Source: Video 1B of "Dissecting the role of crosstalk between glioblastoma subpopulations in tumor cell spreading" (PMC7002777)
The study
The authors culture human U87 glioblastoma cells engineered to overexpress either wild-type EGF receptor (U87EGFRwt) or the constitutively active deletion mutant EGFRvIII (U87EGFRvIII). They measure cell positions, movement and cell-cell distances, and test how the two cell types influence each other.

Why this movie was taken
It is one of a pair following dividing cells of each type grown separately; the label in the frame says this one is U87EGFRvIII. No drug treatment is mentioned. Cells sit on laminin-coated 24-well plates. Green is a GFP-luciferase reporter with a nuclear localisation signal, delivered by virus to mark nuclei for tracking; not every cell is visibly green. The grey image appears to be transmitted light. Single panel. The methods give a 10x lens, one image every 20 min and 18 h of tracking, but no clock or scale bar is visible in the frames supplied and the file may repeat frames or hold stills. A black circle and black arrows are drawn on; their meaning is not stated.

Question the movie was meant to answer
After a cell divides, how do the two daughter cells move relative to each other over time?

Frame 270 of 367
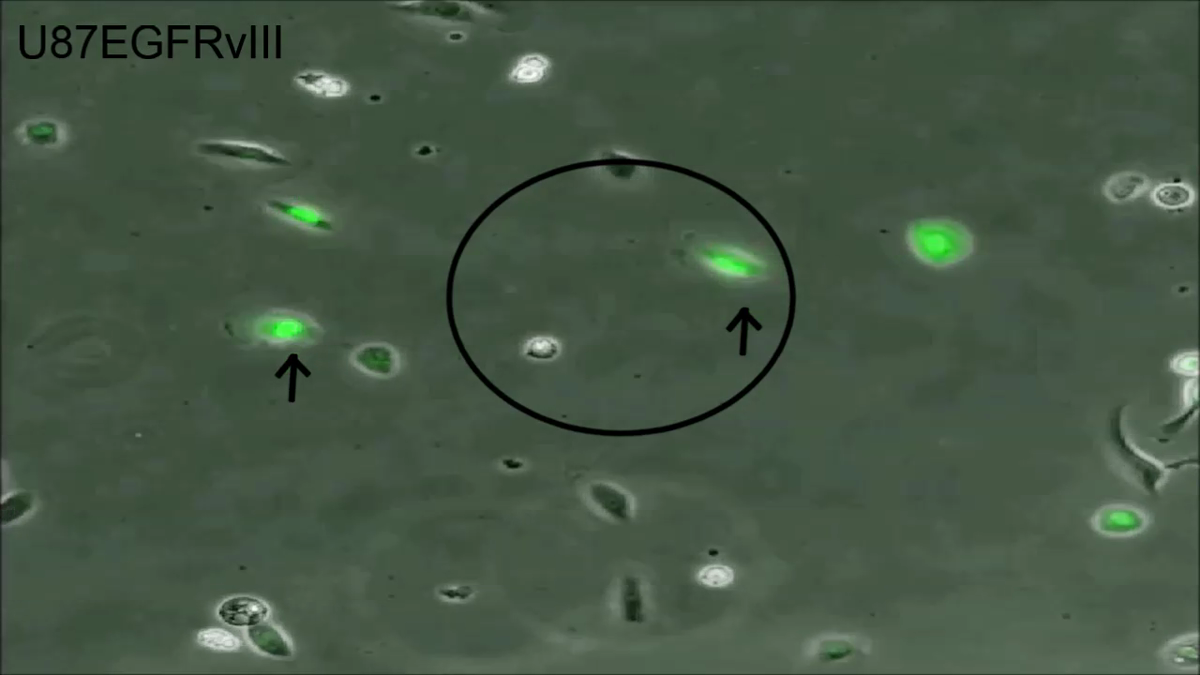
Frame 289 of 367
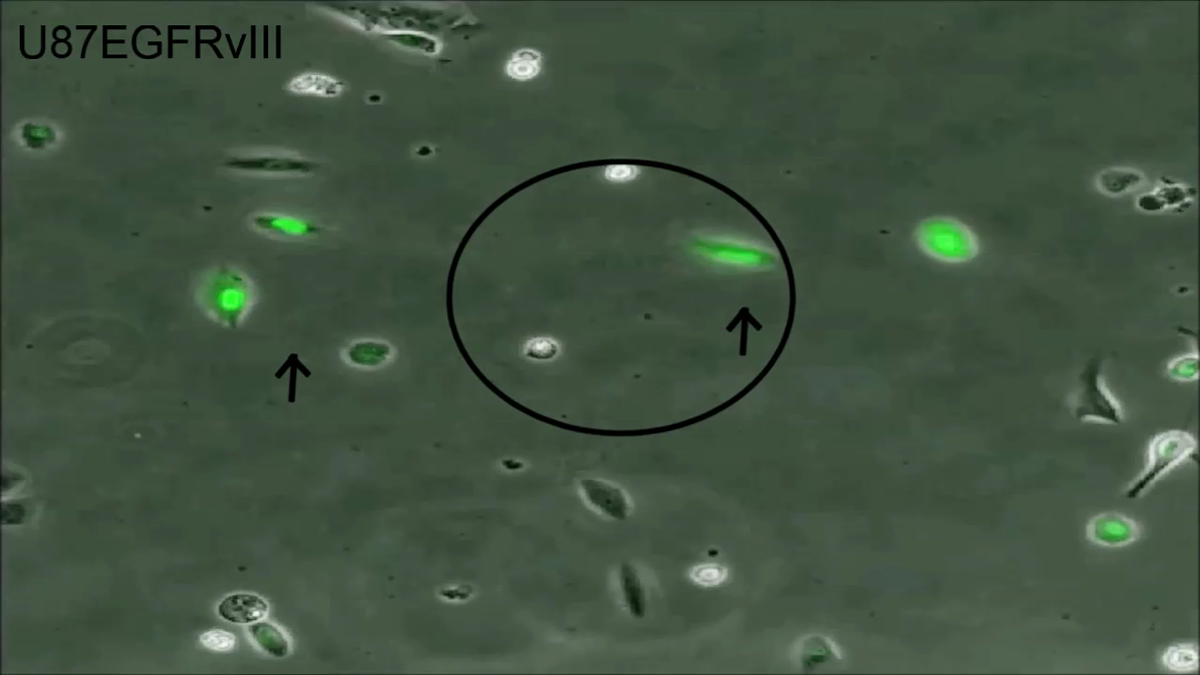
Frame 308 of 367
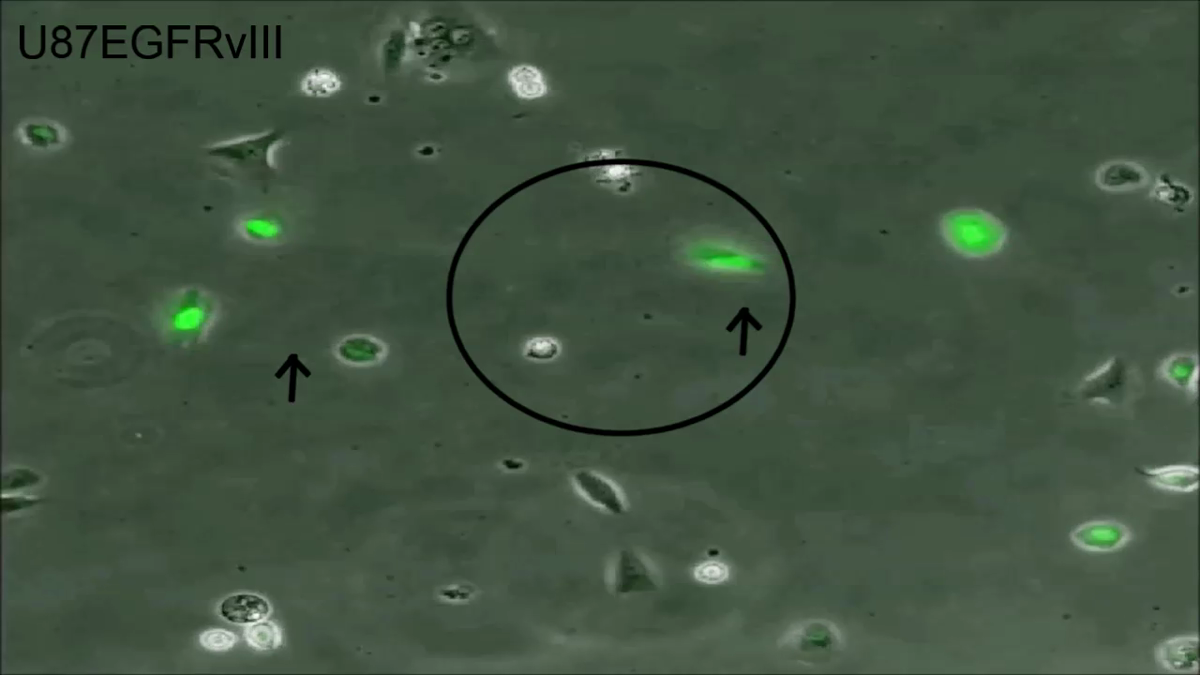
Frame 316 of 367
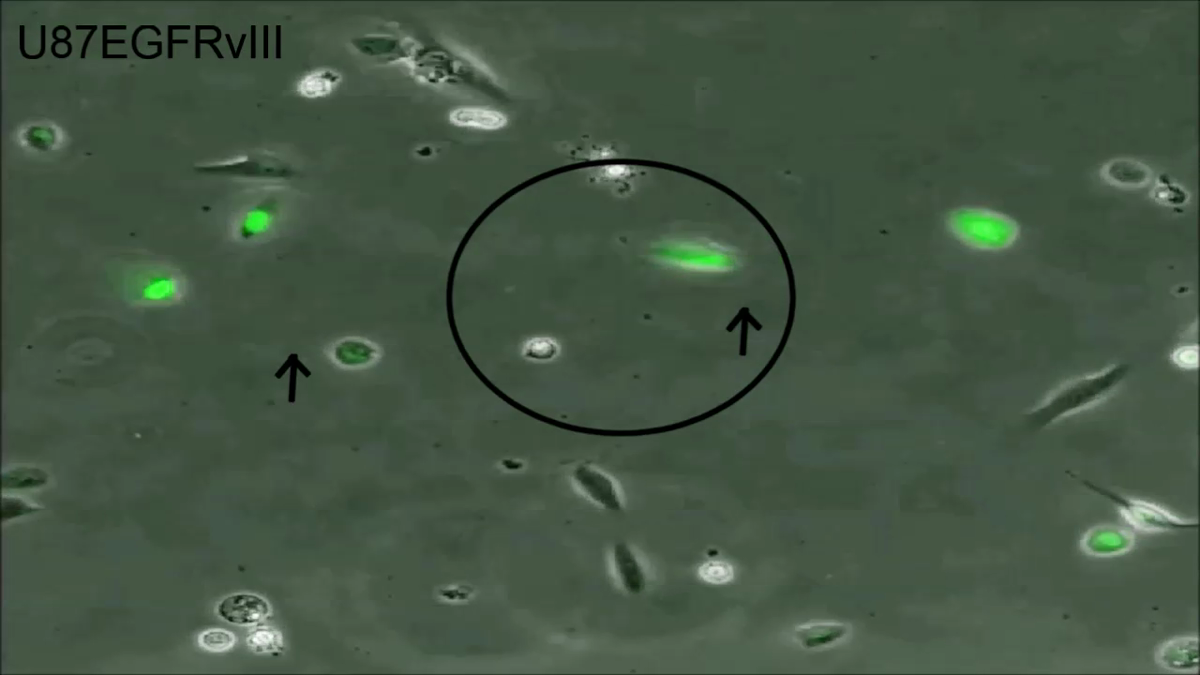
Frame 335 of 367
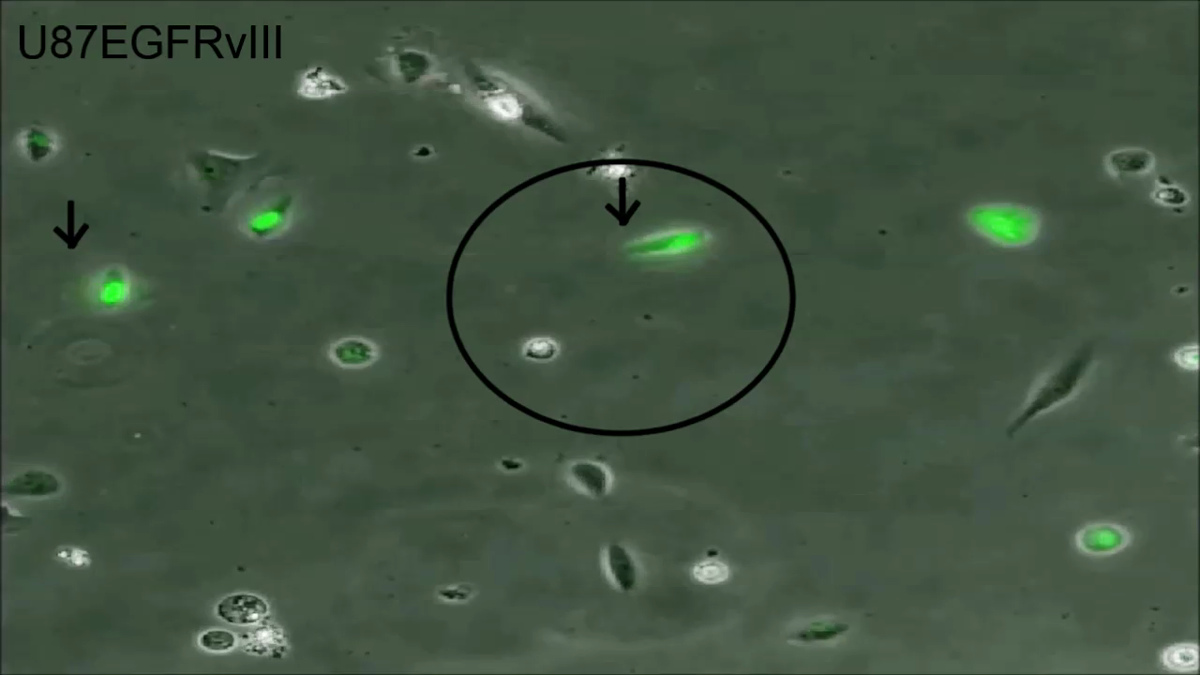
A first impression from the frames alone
A flat tumour cell appears to draw in one round refractile cell, carry it, and then reach a dying cell. Seen: a broad granular cell enters from the field edge around 270-289. Between 308 and 316 the refractile cell, which had long stayed nearby, shifts toward the flat cell. From about 334 it travels the opposite way with the now elongated cell. By 351-366 the pair reaches the cell that rounded and fragmented from about 282. Moving one way and then being carried the other way fits capture better than passive overlap. Known: non-professional phagocytes, including tumour cells, can clear corpses, and dying cells can release attractants. Inference: this may be efferocytosis or cell cannibalism, perhaps guided by a cue from the dying cell. Straight travel and accidental adhesion are the main alternatives. It is a single case and engulfment is not resolved.

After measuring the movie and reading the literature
Brain tumour cell carries a round neighbour
In one case in one movie, a wide glioblastoma cell full of granules meets loose debris, picks up a round neighbouring cell and moves with it to the remains of a cell that has just burst, but whether it swallows anything, or is guided there, was not testable.

What cannot be tested here comes first: this movie has one focal plane and no membrane or death label, so it cannot show swallowing, and one approach to one corpse cannot show guidance.

The event itself is real, as a single case. A broad, granular, unlabelled cell enters from the top edge of the field with a smaller, faintly green cell at its side. A round refractile cell had wandered nearby, with none of its 49 earlier steps above 18 px. Beside the flat cell it jumps 29 and then 37 px. The flat cell slides onto it, and in five of five measured steps they move together; the round cell travels 139 px in all, at 134 degrees to its first move. A fixed speck does not move and a second refractile cell stays in its place, so drift is excluded. Only about 63 of the 367 frames are new images.

Two facts add to the first report. Two of three tracked dark specks are disturbed as the cells arrive; one, still for most of the movie, is no longer separate soon after. The flat cell already has ring-bounded inclusions. Gathering of loose matter fits, but is then not specific to dying cells.

Several measurements speak against the fuller story. The first jump is sideways and brings the round cell no nearer the flat cell's centre; it is then partly overrun. It keeps a bright halo to the end. It was less rounded at the start and changed shape throughout, so it may be alive. Seven of seven later headings lie within about 20 degrees of the corpse, but none of four earlier ones do, although the dying cell had already rounded. The corpse first moves away from the flat cell and toward a GFP-positive cell, then comes back; its last position is not resolved. In the one other contact checked, the cells parted without carriage. None of three other movies showed a clear case, in sampled frames.

The paper, in the text read, uses this movie only for daughter-cell separation. Its plot, Fig. S1A, could not be opened. The nearest known result is astrocytes gathering and engulfing corpses and debris; glioblastoma cells internalising neutrophils is also known. What is left as new is one unlabelled example of a migrating U87EGFRvIII cell carrying a round neighbour. Simple adhesion and phagocytosis remain about equally likely.

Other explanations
1. Simple adhesion: a migrating cell drags whatever is weakly held, about 45% as the full account. FOR: fits all the motion; debris is disturbed as well as a cell. AGAINST: does not explain the ring-bounded inclusions, which may be unrelated.
2. The round cell is alive and moved, or crept onto its neighbour, by itself, about 15%. FOR: less refractile at frames 1-9, changed shape throughout, first jump sideways; another rounded, dimly green cell respread at 182-198. AGAINST: 0 of 49 earlier steps were as large.
3. Guidance by the dying cell, about 10-15%, additional to the above. FOR: after 313, 7 of 7 flat-cell steps head within about 20 degrees of the corpse. AGAINST: before 313, 0 of 4 do (25 to 79 degrees off) although the dying cell had rounded at 282 and was fragmenting by 308; successive steps are not independent; the round cell first lay near the same bearing; this is one approach, with hand-read centres.
4. The corpse's first shifts were caused by the GFP-positive cell below it: possible, since it moved toward that cell at 339-347.
5. Drift or splice artefact: under 3%.

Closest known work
NEAREST: PMC3312890 (opened). Astrocyte processes stick to free corpses and debris, gather them toward the cell body, and the cells engulf whole dead cells. Same: gathering of corpses and debris by a glial-type cell. Differs: normal mouse astrocytes that did not migrate; engulfment shown by electron and confocal microscopy.
PMC11217441 (opened): LN229 and patient glioblastoma cells internalise neutrophils in time-lapse. Same: glioblastoma eater. Differs: neutrophil prey, labelled internalisation.
PMC9632905 (opened): senescent MCF-7 cells overtop and engulf whole neighbours. Differs: breast cancer after doxorubicin, confocal.
PMC6695441 (opened): 21 normal tissue lines phagocytose; it calls cell-in-cell structures well known in cancer.
PMC10669708 (abstract only): senescent cancer cells keep vacuoles after engulfing neighbours.
PMC11119757 (opened by word search only, no match).
LEFT AS NEW: one unlabelled example of a migrating U87EGFRvIII cell carrying a round neighbour to a corpse, without proof of engulfment.

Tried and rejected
Drift or splice as the cause of the jumps: rejected by speck C and the left refractile cell. Counting 367 frames as time points: rejected, about 63 updates. Mitosis of the carried cell: unlikely, refractile for most of the movie without dividing. Heading alignment as proof of attraction: too weak. Shrinking bright area as proof of internalisation: rejected, the drawn circle overlaps it. Contact always leading to carriage: rejected in the one other contact checked, where a GFP-positive daughter touched the dim green cell at 192-230 and they separated. Tracks of the bright sphere and one dark speck did not start; the speck A and corpse tracks jumped to other objects late, and those points were not used.

